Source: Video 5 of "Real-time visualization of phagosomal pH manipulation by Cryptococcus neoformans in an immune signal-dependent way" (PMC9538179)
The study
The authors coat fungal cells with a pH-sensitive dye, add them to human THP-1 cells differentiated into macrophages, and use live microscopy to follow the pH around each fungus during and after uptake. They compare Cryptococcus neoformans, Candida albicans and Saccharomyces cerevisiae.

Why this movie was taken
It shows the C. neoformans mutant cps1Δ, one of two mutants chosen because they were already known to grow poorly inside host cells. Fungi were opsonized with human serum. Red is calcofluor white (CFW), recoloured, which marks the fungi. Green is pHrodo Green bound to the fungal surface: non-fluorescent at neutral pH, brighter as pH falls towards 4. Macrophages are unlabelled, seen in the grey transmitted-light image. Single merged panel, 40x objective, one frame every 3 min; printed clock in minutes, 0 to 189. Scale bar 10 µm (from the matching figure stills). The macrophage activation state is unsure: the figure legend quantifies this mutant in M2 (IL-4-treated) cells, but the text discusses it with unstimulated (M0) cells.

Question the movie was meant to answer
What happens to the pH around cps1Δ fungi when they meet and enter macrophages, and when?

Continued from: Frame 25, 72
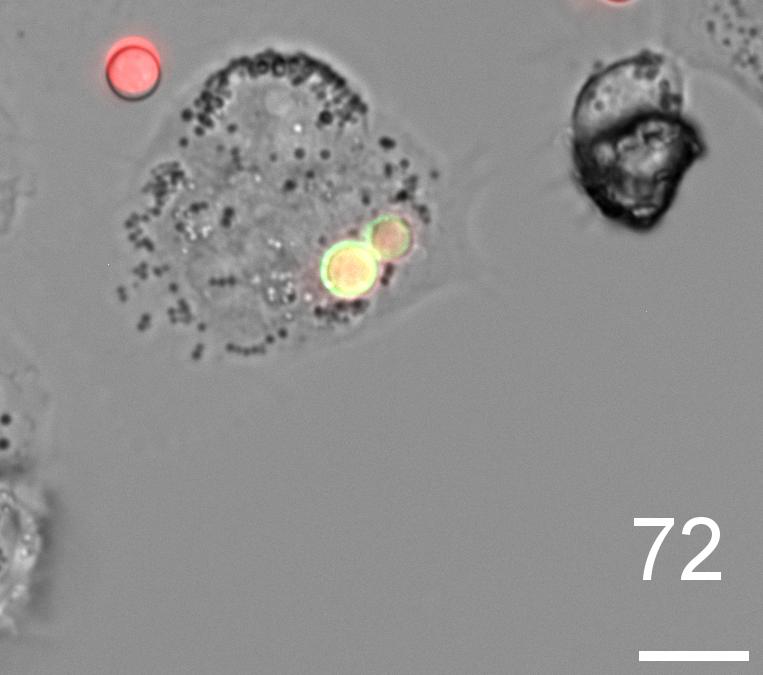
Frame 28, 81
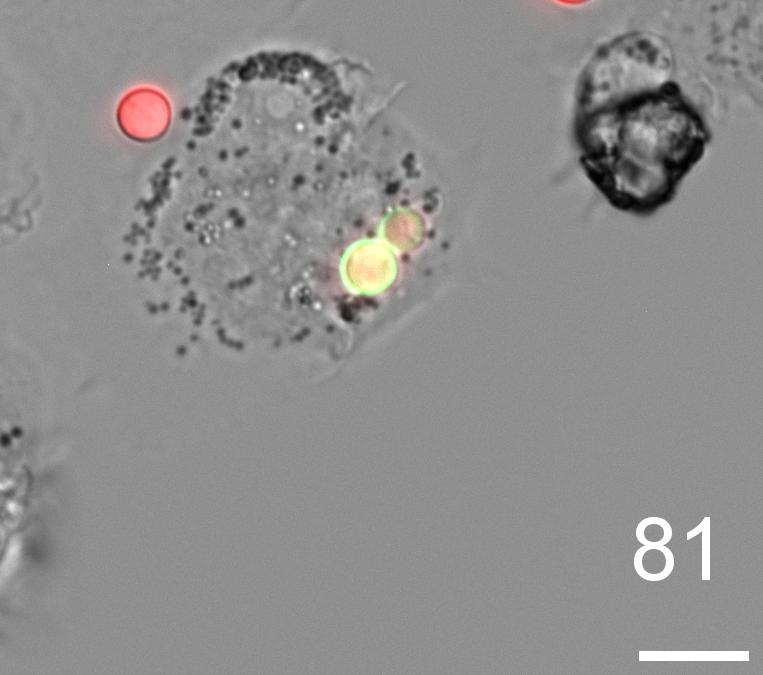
The phagosome stays acidic about 54 min after pHrodo first appeared, so *cps1Δ* shows no sign of leakage or recovery. The larger yeast remains bright. The smaller one's rim looks softer after 78, perhaps from a focus shift, so I would not call it a pH change.

The pair moves nearly 2 µm outward, mostly between 78 and 81, keeping its spacing. Inclusions from the host's far flank to the pair shift about 1.2 µm the same way, while the inclusion cap and the vesicle beneath it barely move. The cap belongs to the upper macrophage, pressed against the host since the start, so most of this step is the host sliding its own cytoplasm past its neighbour, probably by actomyosin, rather than motors pulling on the phagosome alone.

Fine curling ruffles arise beside the pair at 78 and are gone by 81, when folds stand at both ends of that flank. The stretched sheet has lost its pointed tip, leaving a straight edge closer to the pair, probably after adhesions released.

The free yeast drifts away, then returns to within about 1 µm of the upper macrophage's inclusions. It has no visible cup and is pHrodo-dark, so contact remains unproven.

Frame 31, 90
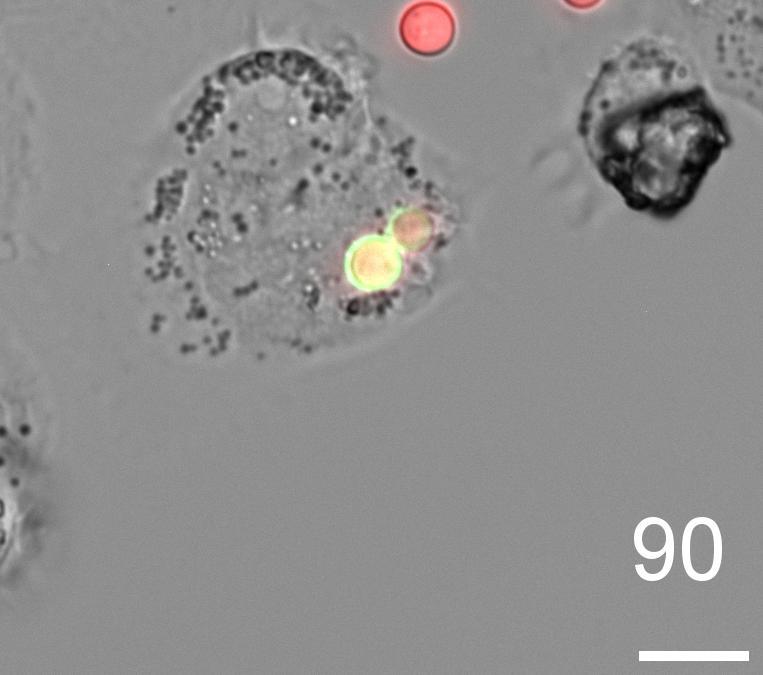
The phagosome stays acidic about 63 min after pHrodo first appeared, with the larger yeast bright and the smaller dimmer. *cps1Δ* therefore still shows no recovery towards neutral. The pair moves less than 1 µm and turns only about 5°, so transport has largely paused.

The host instead reshapes around it. Inclusions on the far flank draw in by roughly 1–2 µm, while the straight edge beside the pair bows outward from 84, as if tension has eased and cytoplasm has shifted towards that side. The old folds are gone by 84; new ruffles stand near the smaller yeast and beside the upper macrophage's inclusion cap by 90.

The free yeast was not captured. It drifts to about 2 µm from the upper macrophage, passes its cap, then moves about 15 µm between 87 and 90, still pHrodo-dark. A thin spike remains where it had been: perhaps a failed tether, perhaps a chance filopodium.

The refractile mass slides about 2 µm over the granular body, uncovering a smooth rim and lengthening faint projections, either filopodia or retraction fibres.

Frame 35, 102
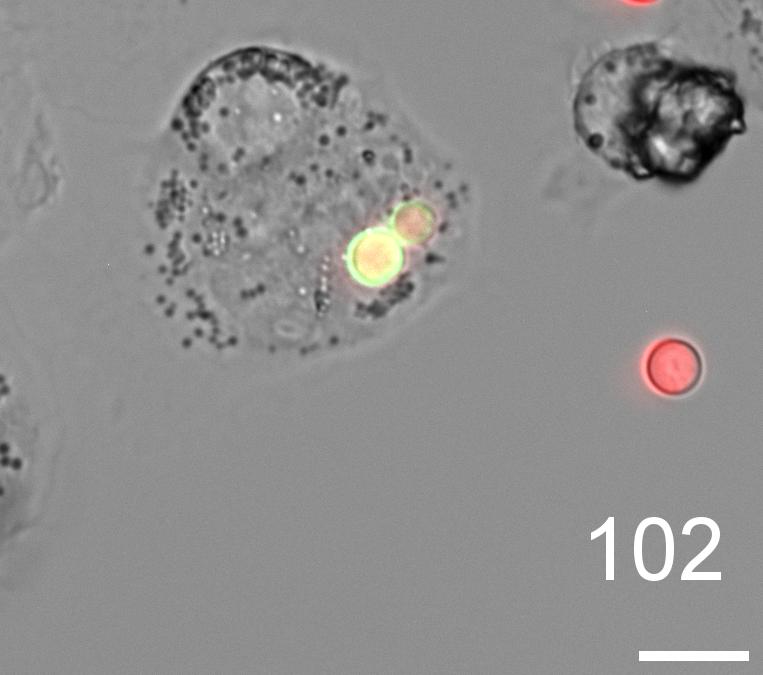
The phagosome holds its acid pH, now about 75 min after pHrodo first appeared: the larger yeast stays bright and the smaller dimmer, so *cps1Δ* still shows no recovery towards neutral. The larger cell barely moves, while the smaller swings around it by roughly 15° by 96 and is back by 102. This looks like brief cytoplasmic or cortical pulling rather than sustained transport.

The host's cortex stays active. At 93 it raises a curved, nearly closed fold 4–5 µm across beyond the smaller yeast, probably an actin-driven circular ruffle; it is gone by 96. The free yeast is about 4 µm from the fold at 93 and never touches it. The fold captured nothing and may have been spontaneous. That yeast covers about 8–14 µm per interval and remains pHrodo-dark. By 102 the upper macrophage's inclusion cap has a sharper, domed rim and has shifted about 1 µm while the host's vesicles stay put, suggesting that this separate neighbour is contracting or thickening there.

The granular body withdraws its folds and rounds by 99, while the refractile mass shifts off it by 2–3 µm.

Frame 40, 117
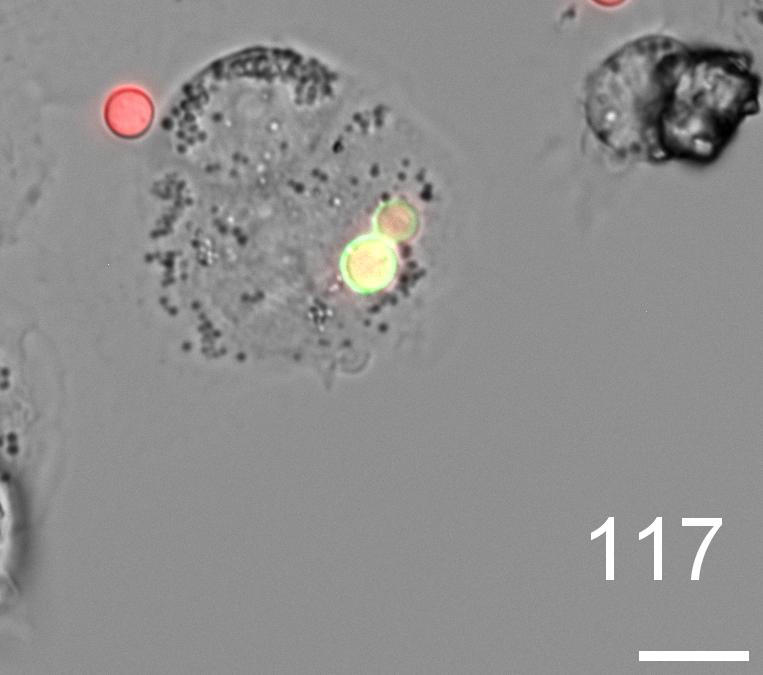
The phagosome still holds its acid pH about 90 min after pHrodo first appeared, so *cps1Δ* shows no detectable recovery towards neutral or leakage. The larger yeast stays bright and the smaller dimmer. The pair turns about 15°, mostly by 111, and keeps that angle through 117 at unchanged spacing. Unlike the swing at 96, this is a lasting reorientation, probably imposed as the host rearranges its cytoplasm: the inclusion cluster beside the larger yeast breaks up and spreads along the pair's outer side.

The host meanwhile loses its angular outline and becomes rounder, as if peripheral tension has been redistributed. It extends two fine projections at 111, which are gone by 114; a curled fold and short spike follow by 117. A free yeast appears within about 1 µm of the upper macrophage's inclusion cap at 117, with no visible cup and no pHrodo signal, so uptake has not been shown.

The granular body throws out a thin fold about 3 µm long at 111 and withdraws it by 114, touching no yeast.

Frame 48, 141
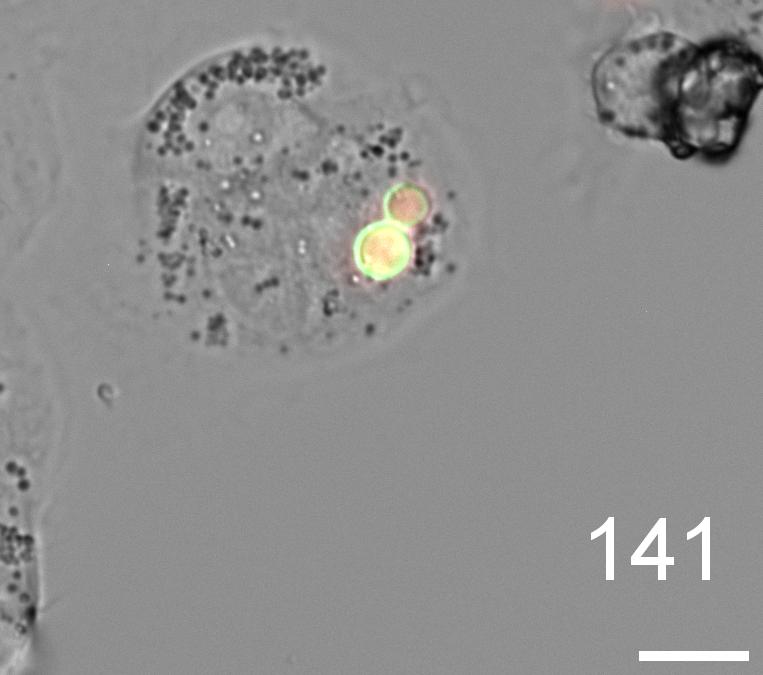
The phagosome keeps its acid pH about 115 min after pHrodo first appeared, so *cps1Δ* still shows no recovery or leakage. Both yeast retain signal, with the smaller one's rim clearer by 141, perhaps from focus. The pair moves nearly 2 µm but turns only about 5°, so the orientation gained by 111 persists. The host's curled fold and spike are gone by 120. Fresh ruffles spread along the flank near the larger yeast at 123 and collapse by 126, after which a smooth, thin margin extends beyond the pair, probably a spread lamella.

The free yeast was not captured. By 120 it has moved about 10 µm along the upper macrophage's inclusion cap, and a pointed fold stands where it had been, gone by 126. As at 90, this could be contact-triggered ruffling or a failed tether. A free yeast, probably the same one, then passes the granular body's folds and leaves view by 138, pHrodo-dark throughout.

A curved rim beneath the cap, clearest at 138, outlines the upper macrophage as a separate cell pressed onto the host. The pale oval inside it is only about 2.5 µm across, so it is more likely a nucleolus or vacuole than a whole nucleus.

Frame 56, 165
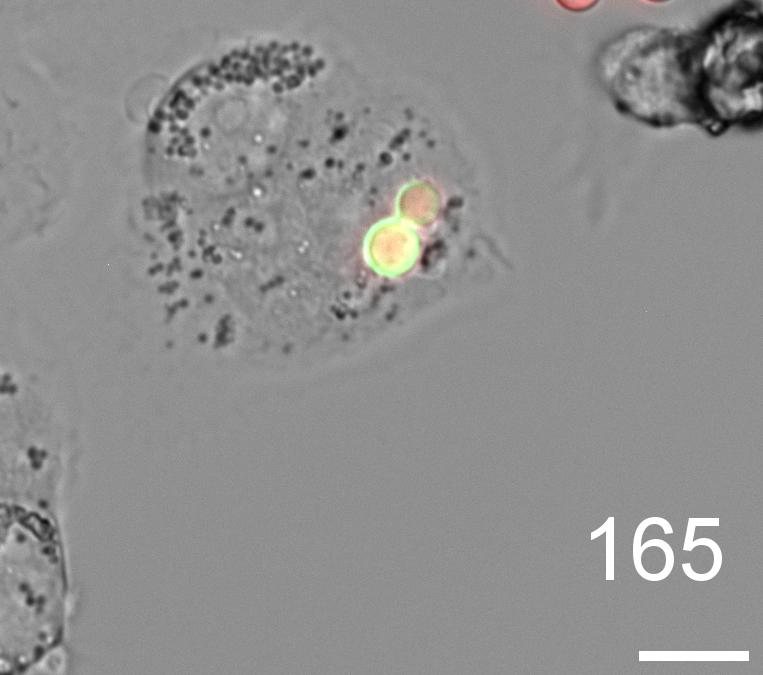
The phagosome still holds its acid pH about 138 min after pHrodo first appeared, so *cps1Δ* shows no recovery towards neutral or leakage. The larger yeast stays bright and the smaller dimmer. The pair creeps only about 1 µm outward and hardly turns, at constant spacing, so transport is nearly paused.

The host's cortex is livelier. At 153 it pushes out a smooth, rounded protrusion about 4 µm across beside the pair, gone by 156, and a pointed fold stands on that flank by 165. The rounded shape suggests a pressure-driven bleb, although a curled ruffle could look similar. Another rounded outgrowth appears at 165 beside the inclusion cap, probably from the upper macrophage, whose curved boundary with the host still shows at 144. Neither touches a yeast.

The granular body ruffles at 144, then mostly smooths. From 150 to 162 free yeast of two clearly different sizes appear in turn several micrometres away; none is captured and all are pHrodo-dark. Another nearby macrophage extends a thin process at 150, then shows a domed, sharp rim, probably from retraction.

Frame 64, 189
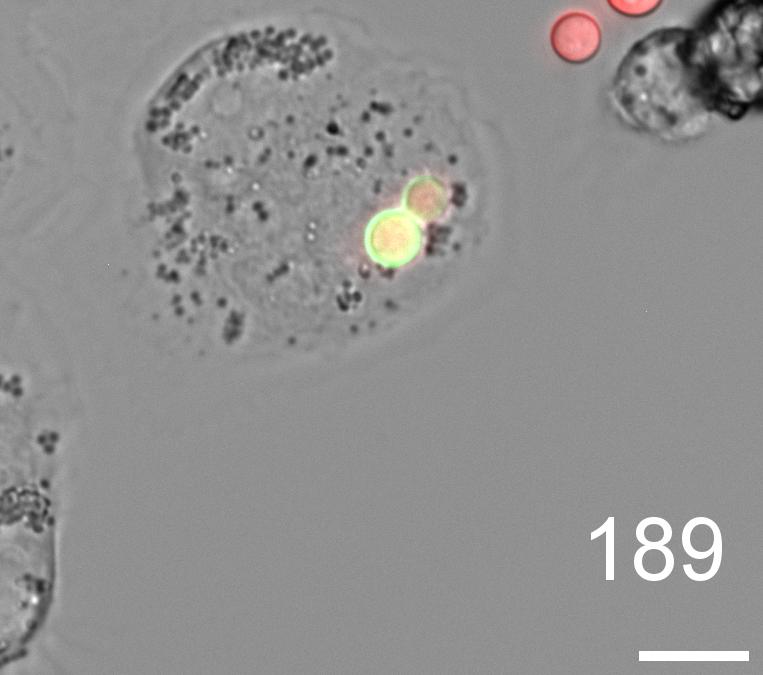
The phagosome holds its acid pH to the end of the movie, about 162 min after pHrodo first appeared. *cps1Δ* therefore shows no recovery towards neutral, leakage or escape in this single uptake event. Saturation could hide small changes on the larger yeast, but the smaller, unsaturated one is steady too. Neither visibly enlarges or buds here, which fits the mutant's known poor growth inside hosts, but 24 min is too short to prove arrest. The pair shifts under 1 µm, no more than the macrophages around it, so it is essentially stationary in its host, apart from a turn of about 8°.

The host remains viable-looking. Its earlier fold is gone by 168; a small rounded protrusion near the smaller yeast at 174 is gone by 177, and curled folds around 180–186 mostly flatten by 189. By then the upper macrophage's cap and the yeast lie within one continuous-looking outline, probably because the two cells overlap closely, although fusion cannot be excluded.

A free yeast ends about 2 µm from the granular body, uncaptured and pHrodo-dark, again linking acidity to uptake.

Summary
Macrophages engulf opsonized yeast by wrapping actin-driven membrane around them, and the sealed phagosome then normally acidifies through V-ATPase and lysosome fusion. Here, free *cps1Δ* yeast arrived passively, mostly by drift. One joined pair, probably mother and bud, touched a macrophage by clock 15. Membrane folds rose around it at 18 and collapsed into a smooth enclosing rim at 21, probably marking closure. pHrodo signal was absent at 24, appeared on both yeast at 27, and climbed to a plateau by about 48–51; the smaller yeast rose in parallel but stayed dimmer. The signal then persisted until 189, so pumping probably balanced leak and the membrane probably stayed intact. The pair moved only a few micrometres at a time and turned at constant spacing, much of it along with the host's own cytoplasm or with the cells as a whole, while the host's cortex repeatedly ruffled and re-spread. Other yeast came within 1–2 µm of macrophages without visible capture and stayed pHrodo-dark. The engulfed yeast showed no new bud, obvious enlargement or escape.

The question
The surroundings of *cps1Δ* stay near neutral outside and through initial contact (0, 15), become acidic about 3–9 min after apparent engulfment (between 24 and 27), keep acidifying for about 20–25 min, and remain acidic to the end (63, 90, 189), about 162 min after onset. Free yeast in the same frames as the bright pair stay dark (90, 189), which ties acidification to uptake. The smaller yeast never saturates the display, so its flat signal makes a lasting loss of acidity unlikely; in another movie of this study, yeast that are expelled lose their pHrodo signal plainly. The movie answers direction and timing clearly for this one event, but the general question only partly. It shows one uptake, no pH calibration, saturation on the larger yeast and no resolved moment of sealing. Without matched wild-type yeast, it cannot show that losing CPS1 causes this acidification; the uncertain activation state also limits generalization.

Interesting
1. The smaller engulfed yeast stays pHrodo-dimmer, yet both start together and the smaller keeps about half the larger's signal, which favours less bound dye over a separate, less acidic compartment. CFW also weakens on the smaller yeast after uptake, mostly by about 36–42, then stays flat for over two hours while free yeast remain brighter (90). That plateau argues against simple bleaching and suggests acid-sensitive CFW or a change in the wall, although pHrodo light leaking into the other display channels makes the size of the drop uncertain. Co-labelling with a pH-insensitive surface dye, calibrating in buffers and marking phagosome membrane (LAMP1) would separate these.

2. Two touching macrophages at 0, still divided by a boundary at 15, share one continuous-looking outline by 189. IL-4 can promote macrophage fusion (PMC4675895), but close overlap is more likely here: a clear curved rim separates them at 138–144, and the upper cell's inclusion cap moves independently of the host between 78 and 102. Fusion after 144 cannot be excluded. Mixing macrophages with two cytoplasmic colours and labelling nuclei would test it.

3. Dark inclusions cluster beside the pair (63, 90, 189). If they are lipid droplets, they could be interacting with the phagosome or merely crowded by it. Clustering is visible; recruitment is a guess, since the host held many inclusions along its edge before uptake. BODIPY imaging, compared with inert beads of matching size, would test it.

